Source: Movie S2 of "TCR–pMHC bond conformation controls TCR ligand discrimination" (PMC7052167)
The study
The authors use FRET between fluorescent dyes to measure distances between T-cell receptors and peptide-MHC (pMHC) molecules, and within receptor complexes, in live primary mouse T cells placed on glass-supported lipid bilayers or coated glass carrying pMHC.

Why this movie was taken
It is a quality control of the artificial bilayer; the methods describe no cells in this test. The bilayer (mainly POPC, with nickel-chelating lipids that hold His-tagged proteins) carries 32 nM Cy3-labelled pMHC; the red signal is presumably Cy3. According to the methods, a 532-nm laser (60 mW) bleaches the centre of the imaging area for 5 s, and the bilayer is imaged with an LED at 10 s intervals. Single panel. The printed clock runs from 0.00 to 6.88 m (presumably minutes); with 87 frames this is about 4.8 s per frame if evenly spaced, which does not match the stated interval. Which peptide was used is not stated. Scale bar 5 µm.

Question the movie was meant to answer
How does the fluorescence in and around the bleached area change over time, and is the bilayer fluid and intact?

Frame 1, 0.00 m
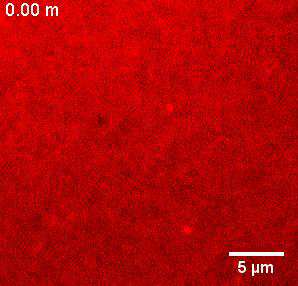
The system is a cell-free stand-in for the surface of an antigen-presenting cell: a mainly POPC bilayer, presumably riding on a thin water film above the glass, with nickel-chelating lipids gripping the His tags of Cy3-labelled pMHC. If each pMHC moves with its lipid anchors, it should wander sideways in the membrane plane, as pMHC must do if T-cell receptors are to gather it at a contact. The laser will permanently destroy Cy3 in a central patch without removing the proteins. Unbleached pMHC can then refill the patch only by diffusing in (or, less likely, by fresh binding from solution), while immobile pMHC would leave it dark.

The bilayer appears unbleached now: Cy3-pMHC covers the whole field, roughly 27 µm across, with no central dark patch. The coat is continuous at this resolution, with no large gaps or tears; its gradual dimming across the field is probably uneven illumination. Two small bright spots are probably clustered pMHC or adherent lipid vesicles, and a submicrometre dark spot left of centre could be a small defect or debris. Even coverage argues for an intact membrane but says nothing about fluidity, since pMHC stuck to glass could look equally uniform.

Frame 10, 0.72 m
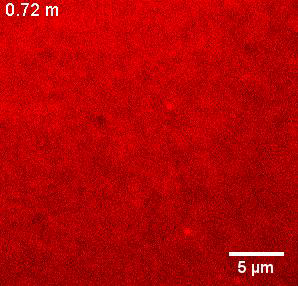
The bilayer did not visibly change over these 43 seconds: no bleached patch has appeared, and Cy3-pMHC still covers the whole field at about the same brightness. This probably remains the pre-bleach baseline. The steady signal means that the imaging light destroys little Cy3 on this timescale and that there is no large net loss of pMHC from its nickel-chelating lipids, so a later dark patch could be credited to the laser.

The two bright spots hold their positions, so those clusters or vesicles are probably stuck to the glass or the membrane. The small dark spot also stays put without filling in. If it lies in the sample, it is probably a pinned defect or particle that excludes pMHC, although dust in the light path would look the same. These fixed spots say little about the surrounding coat, where exchange of identical pMHC molecules would be invisible, so fluidity is still untested.

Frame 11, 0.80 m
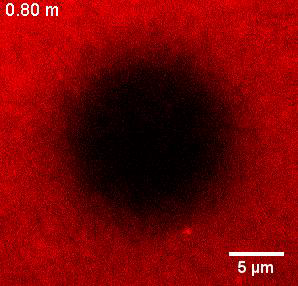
The laser has now destroyed Cy3 on nearly all the pMHC in a central disc about 16 µm wide at half depth, leaving only 2-4% of the signal in the middle, within one 4.8-second step that fits the 5-second pulse. The steady baseline before it makes the laser the clear cause. The proteins and lipids are presumably still there, only dark, although a membrane stripped from the glass would look the same; refilling would argue against that.

The upper bright cluster or vesicle lies inside the disc and has lost most of its signal, while the lower one, just outside, still shines in place, so the bleaching is local. The surrounding coat is not spared: pMHC just beyond the disc has lost 15-35% of its signal and the far corners a few per cent.

The disc's edge grades over about 7 µm. Falling laser intensity would produce this, but so would pMHC crossing the border during the pulse: on a comparable nickel-chelating bilayer, single His-tagged pMHC moved at 0.44 µm²/s [PMC3701909], which would carry them some 3 µm in 5 s. One frame cannot separate these, so fluidity remains untested.

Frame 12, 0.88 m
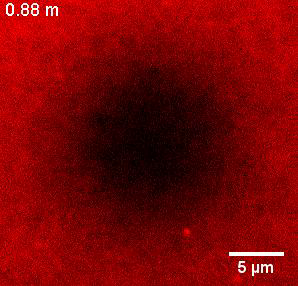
Cy3-pMHC is moving sideways across the bleach border, the first direct sign that the bilayer is fluid. Within about 5 s the bleached disc has shrunk from its rim while its centre stays nearly black, and the coat just outside the old edge seems to have dimmed. That pairing suggests exchange: intact pMHC wanders in as bleached pMHC wanders out. Binding from solution, or Cy3 recovering from a reversible dark state, should instead brighten the whole disc, centre included, without dimming the surroundings.

At roughly 1 µm²/s, molecules would spread about 4 µm in this time, comparable to the softening seen. Some of the earlier graded edge was therefore probably diffusion during the pulse.

Refilling of the outer disc argues that membrane remains there, though the centre is untested. A small dark spot has re-emerged left of centre, probably the earlier pinned defect or debris. The lower bright cluster stays put, so it is not sharing this movement.

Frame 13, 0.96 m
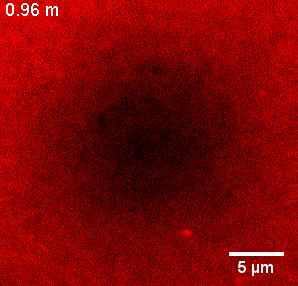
Unbleached Cy3-pMHC has now reached the middle of the bleached disc: about 5 s ago the centre carried under a tenth of its starting signal, and now it carries about a fifth, though it is still the dimmest region. The rim brightened first and the centre later, the order expected if molecules wander in from the surrounding coat; binding from solution should not favour the rim. This also answers the earlier doubt about the centre, because refilling there means the laser bleached the dye without stripping the membrane away.

At roughly 1 µm²/s, pMHC would spread about 6 µm in the 10 s since bleaching, comparable to the disc's radius of about 8 µm, so the timing fits lipid-like mobility. If frames were really 10 s apart, the estimate would roughly halve.

The dark spot left of centre stands out more clearly as pMHC fills in around it. A second dark spot has now emerged in the upper part of the disc, where the coat looked even before the pulse. Something immobile there was probably bleached, or the laser damaged the membrane locally. Full recovery, and thus the immobile fraction, remains open.

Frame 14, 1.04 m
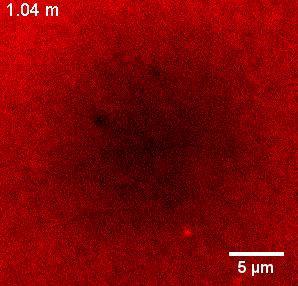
Unbleached Cy3-pMHC keeps mixing into the bleached disc: over this 5 s the centre has risen from about a fifth to nearly a third of its starting signal, and the sharp disc has become a broad dip that fades into the surrounding coat with no clear border. The dip stays centred where the laser struck, to within about 0.1 µm, which argues for random wandering from all sides rather than the membrane flowing across the glass. Starting from the graded disc left by the laser, diffusion at about 0.9 µm²/s would return about 32% of the central signal by 14 s, close to what is seen.

No bright cluster has reappeared inside the disc, although mobile pMHC now surrounds its old site. The bleached cluster or vesicle has therefore probably not exchanged much pMHC with the fluid coat so far. The two small dark spots stay unfilled in the same places. The dip is still incomplete, but since it is still filling, the remaining darkness cannot yet be read as an immobile fraction.

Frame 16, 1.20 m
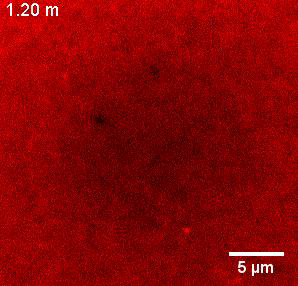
Random wandering of pMHC keeps evening out the coat. Over these 10 s, unbleached Cy3-pMHC has lifted the middle of the bleached area from about a third to about half of its starting signal, still at roughly 8-11% of the starting signal per 5 s. The two regions are at different stages: the outer disc gained most in the first step after the bleach and now fills more slowly, as expected where the gradient has already flattened, while the middle is still fed by molecules arriving from the rim. Further out the coat stays at about 80-88%, so the dip is broad but not yet shallow. Diffusion at about 0.9-1.0 µm²/s, starting from the disc the laser left, predicts 47-50% at the centre by 24 s, so the pace still fits lipid-like mobility.

The dark spot left of centre persists, and the second, fainter one in the upper part of the former disc stays in place. It lies about 3.5 µm from the bleached cluster, so it is a separate flaw, perhaps a pinned defect or immobile material that was bleached. Elsewhere the refilled membrane looks continuous.

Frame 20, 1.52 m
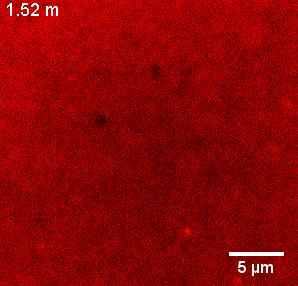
Diffusion is still erasing the bleached area, but now slowly. Over these 19 s, intact Cy3-pMHC has lifted the centre only from about half to 63% of its starting signal, compared with the much faster gain of the first 25 s. A wide, shallow bowl remains: once the uneven illumination is allowed for, the centre is still nearly a quarter dimmer than the coat 13 µm away. By eye it merges with the general dimming from the upper left toward the lower right. Diffusion at 0.9 µm²/s predicts 63% at 43 s, so the slowing is what a flattening gradient should produce.

The shape of the remainder also bears on immobile pMHC. Bleached molecules stuck in place would leave a faint disc with the laser's original outline, whereas the remaining dip is a smooth bowl, so most pMHC is probably mobile. A small immobile fraction cannot be excluded yet.

The two dark spots inside the former disc persist, and the lower bright cluster stays put. These look like small fixed flaws or particles in an otherwise continuous, fluid coat.

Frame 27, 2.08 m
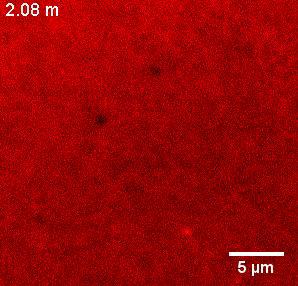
Diffusion is now in its slow late phase: over these 34 s, intact Cy3-pMHC has lifted the former centre from about 63% to 74% of its starting signal. A very shallow bowl remains, about 12% dimmer at the centre than near the edge of the field, although by eye it merges with the gradual dimming toward the lower right. Diffusion at 0.9 µm²/s predicts 75% at this time. At that rate molecules have typically spread some 17 µm in the 77 s since bleaching, beyond the edges of this field.

The surrounding coat has also changed: near the edge of the field it stands at about 84-88% of its starting signal, as expected if bleached pMHC has mixed into it. A match in brightness between centre and surroundings would therefore show good mixing, but not full recovery.

Both dark spots in the former disc hold position without filling in. The third, very faint one lies outside it and looked the same before the pulse, so not all such flaws were made by the laser. The two inner spots, in contrast, are deeper relative to their surroundings than before the bleach. The lower bright cluster also remains pinned, while the coat around it looks continuous.

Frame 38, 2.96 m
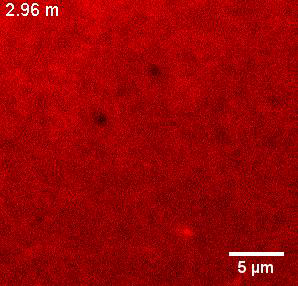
Diffusion has now brought the coat of Cy3-pMHC close to even mixing. Over these 53 s the former centre rose from about 74% to 80% of its starting signal, more than the flicker between frames, with most of the gain before about 2.7 m. Only about 5% separates it from the coat near the edge of the field. The pMHC are presumably still wandering just as fast, but swaps between equally mixed areas cannot be seen.

The centre is levelling off at about 80% and the outer coat at about 85%, both a little below where they began. In an unbounded membrane, diffusion at 0.9 µm²/s would have lifted the centre to about 83% by now, so the shortfall is still small and could come from slow bleaching by the imaging light, some immobile pMHC or display scaling.

The dark spots neither fill nor grow, even with over two minutes for mobile pMHC to reach them. Simple patches of bleached, fluid membrane would have refilled, so pinned defects, particles or immobile bleached pMHC remain likelier. The lower bright cluster also stays anchored, and no new holes or tears appear.

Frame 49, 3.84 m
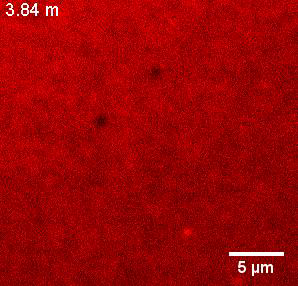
The bilayer did not visibly change over these 53 s, but it has levelled off short of its starting brightness. The former bleached centre holds at about 80% of its pre-bleach signal and the coat near the edge of the field at about 85%, so pMHC is almost evenly mixed but some Cy3 signal is missing everywhere. In an unlimited fluid membrane, fresh pMHC from beyond the field should have lifted the centre to about 87% by now. A deficit shared across the field is not the mark of pMHC stuck in the disc. It could mean that the connected membrane is only a few tens of micrometres wide and its supply of unbleached pMHC is running out, or that the imaging light slowly bleaches Cy3 as fast as diffusion replaces it. A small immobile fraction, at most a few per cent, could explain the last difference between centre and edge.

The coat keeps its continuity three minutes after the bleach, so the laser pulse has caused no delayed tearing. The two main dark spots remain unfilled and the lower bright cluster stays anchored. The third, faint dark spot is hard to see now, but it was always near the noise, so this is not evidence that pMHC has filled it.

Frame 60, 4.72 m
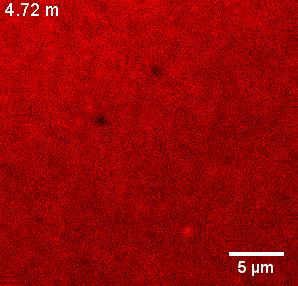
The bilayer is effectively at rest: the Cy3-pMHC coat did not visibly change over these 53 s. By about 4 minutes after the bleach, diffusion at roughly 1 µm²/s should be adding only 1-2% more signal at the former centre, well below the flicker.

The lower bright cluster or vesicle still shines in place, which helps with the question of fading. Fresh pMHC from beyond the field could hide slow bleaching of the fluid coat, but a pinned cluster that exchanges little, as its bleached neighbour seemed to, should have no such supply. Its persistence therefore suggests that the imaging light destroys little Cy3, though the intensity is not measured.

The two main dark spots stay unfilled. A faint one outside the former disc, toward the lower left, is discernible again, probably the third spot noted earlier, so pMHC had not filled it. The coat otherwise remains continuous.

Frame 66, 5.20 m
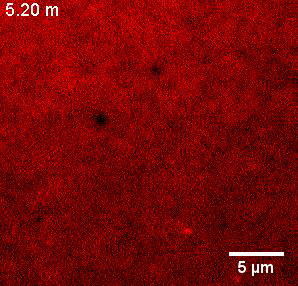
The Cy3-pMHC signal stayed steady for most of this interval, then dropped by about a quarter across the whole field in the last 5-10 s, most obviously in the lower half. Diffusion cannot explain this: at about 1 µm²/s, pMHC spreads only 4-6 µm in that time, so it could not thin out the whole field at once. A second central bleach would leave a disc, and none is visible. Sudden loss of pMHC from the nickel-chelating lipids, of Cy3 to light, or of illumination should weaken all contrast along with the signal. Instead, the grain, the brightness gradient and the dark spots all sharpened, so a changed background or display range is much likelier than any change in the bilayer.

The membrane shows no spreading hole or tear. The two main dark spots look deeper but have not clearly grown, and the third, toward the lower left, is now distinct, as the higher contrast would make it. The lower bright cluster remains pinned.

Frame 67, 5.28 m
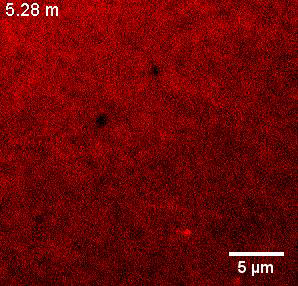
The Cy3-pMHC coat stays continuous while the field-wide dimming deepens: its mean falls by a further 9% or so over this 5 s, well beyond the usual flicker of about 1%, so the fall noted last time was not a one-frame flicker. The bilayer shows no new disc, spreading hole or tear. Diffusion still cannot explain a field-wide fall, because wandering only redistributes pMHC.

The pinned lower cluster now stands out more strongly from the coat, and the grain, gradient and dark spots have gained contrast again while the signal fell. That fits a progressive shift of the background level or display range. Proportionally weaker illumination should reduce all of these. Selective loss of mobile pMHC from its nickel-chelating lipids would spare a cluster, but it would not steepen the brightness gradient of the remaining coat and would be oddly abrupt after minutes of stability.

The two main dark spots remain unfilled and have not clearly grown, and the third, toward the lower left, is still faintly visible. None of this changes the earlier evidence for fluidity.

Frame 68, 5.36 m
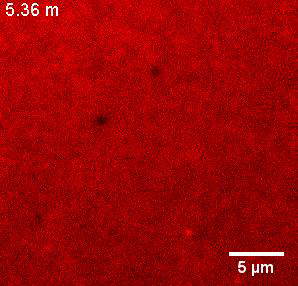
The Cy3-pMHC coat has regained roughly its earlier brightness across the whole field within about 5 s, so the preceding dimming was reversible and probably never a change in the bilayer. Destroyed Cy3 would not come back, and pMHC lost from the nickel-chelating lipids would have had to rebind everywhere almost at once. Diffusion would also be too slow: at about 1 µm²/s, pMHC covers only some 4 µm in this time, and no refilling front moves in from the edges. The selective loss of mobile pMHC that I left open last time can therefore be largely set aside in favour of a brief shift in focus, background or display scaling.

The two main dark spots look shallower, but pMHC has probably not begun filling them, because the grain and the pinned lower cluster lost contrast at the same time. All these flaws stay in place, and the coat remains continuous.

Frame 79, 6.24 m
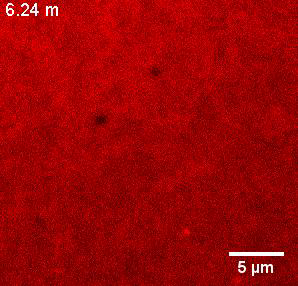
The Cy3-pMHC coat stayed evenly mixed and did not visibly change over these 53 s. Its brightness held steady, so the recent dimming has not returned, which supports reading it as a brief imaging effect rather than a loss of pMHC. At about 1 µm²/s, diffusion would add less than 1% at the former bleached centre, far below the flicker, so this stretch cannot sharpen the mobility estimate.

The lower bright cluster wanders by no more than about 0.2 µm, close to the resolution limit. A freely diffusing pMHC would typically travel some 15 µm in that time, so the cluster is clearly held in place; the slight wobble could be a tethered vesicle jiggling, or simply noise. The two main dark spots remain unfilled, and the faint third one comes and goes near the noise without pMHC clearly filling it. More than five minutes after the bleach, the membrane shows no spreading holes or tears.

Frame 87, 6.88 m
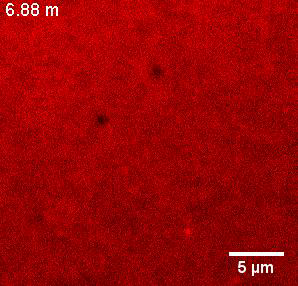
The bilayer ends the movie at rest: over these last 38 s, the Cy3-pMHC coat changed by no more than the flicker between frames. Six minutes after the bleach the former centre stands at about 80% of its starting signal and the coat near the edge of the field at about 84%, so pMHC is well mixed, but the whole field remains dimmer than before the pulse. An unlimited membrane with a mobility of about 0.9 µm²/s should have reached about 92%. A limited connected membrane, slow bleaching by the imaging light or a shift in display scaling could account for the rest.

Across the movie, the early inward refilling from the rim shows that most pMHC can move sideways, so T-cell receptors should be able to gather it at a contact, though no cells test that here. What is left with the disc's own outline amounts to only a few per cent, so any immobile fraction is small. The mobility estimate would roughly halve if frames were really 10 s apart.

The coat remains continuous, without spreading holes or tears. The three dark spots stay unfilled and the lower bright cluster stays anchored, so these are probably isolated flaws or particles. The bleached upper cluster never regained its signal, suggesting little exchange with the fluid pMHC.

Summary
The system is a cell-free stand-in for an antigen-presenting cell surface, a POPC bilayer whose nickel-chelating lipids hold Cy3-labelled pMHC. From 0.00 to 0.72 m the pMHC coat is continuous and steady. By 0.80 m the laser has destroyed Cy3 in a central disc about 16 µm wide. By 0.88 m the disc is refilling from its rim, and by 0.96 m weak signal reaches the centre, as expected if intact pMHC wanders in while bleached pMHC wanders out. The centre regains about half its starting signal by 1.20 m, then slows as the gradient flattens: 63% at 1.52 m, 74% at 2.08 m and about 80% from 2.7 m on. The early pace fits about 0.9-1.0 µm²/s, or half that if frames are 10 s apart; single His-tagged pMHC moved at 0.44 µm²/s on a comparable bilayer [PMC3701909]. The coat then stays nearly evenly mixed to 6.88 m, at about 80-85% of its starting brightness, apart from a reversible field-wide dimming at 5.12-5.28 m, probably a background or display effect. Two dark spots in the former disc never refill.

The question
Fluorescence vanishes from the centre at 0.80 m, returns from the rim inward at 0.88-1.20 m, and is nearly even by about 2.7 m, while the coat outside the disc dims as bleached pMHC mixes into it. The movie answers clearly that the bilayer is fluid: most pMHC moves sideways. Binding from solution would brighten the disc without favouring its rim. The residual disc is only a few per cent deep, so any immobile fraction is small. On intactness the answer is partial. Refilling shows that the membrane survived the laser and is connected across the border, and no tear spreads by 6.88 m, but small flaws persist and holes below resolution would be missed. The uncertain frame interval limits the mobility estimate.

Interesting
First, the whole field, not just the disc, settles at about 80-85% of its starting signal, whereas an unlimited membrane should reach about 92%. Perhaps the connected membrane is only some 40-45 µm across, or the imaging light slowly bleaches Cy3 (low confidence). A wider view, and an unbleached control area under the same light, would separate these.

Second, the two inner dark spots deepen after the bleach. The one left of centre falls from about 70% to 50% of its surroundings and the upper one from nearly even to about two-thirds, both apparent within 5-10 s of the pulse, while the third spot, outside the disc, does not change. Probably the inner spots held immobile pMHC that was bleached and not replaced; laser damage is an alternative (moderate confidence). A second lipid dye would separate lost lipid from trapped pMHC.

Third, the upper bright cluster keeps only about a fifth of its excess signal after the pulse and never regains more, although mobile pMHC surrounds it. It may be a poorly exchanging aggregate or adherent vesicle (moderate confidence). Bleaching single clusters beside a lipid dye would test exchange.

Fourth, single pMHC in the companion tracking movie spread at roughly 4 µm²/s by its printed clock, several times faster than here. Different bilayers, crowding at this higher coverage, or an incorrect clock could explain it (low confidence); repeating both tests on one bilayer would tell.

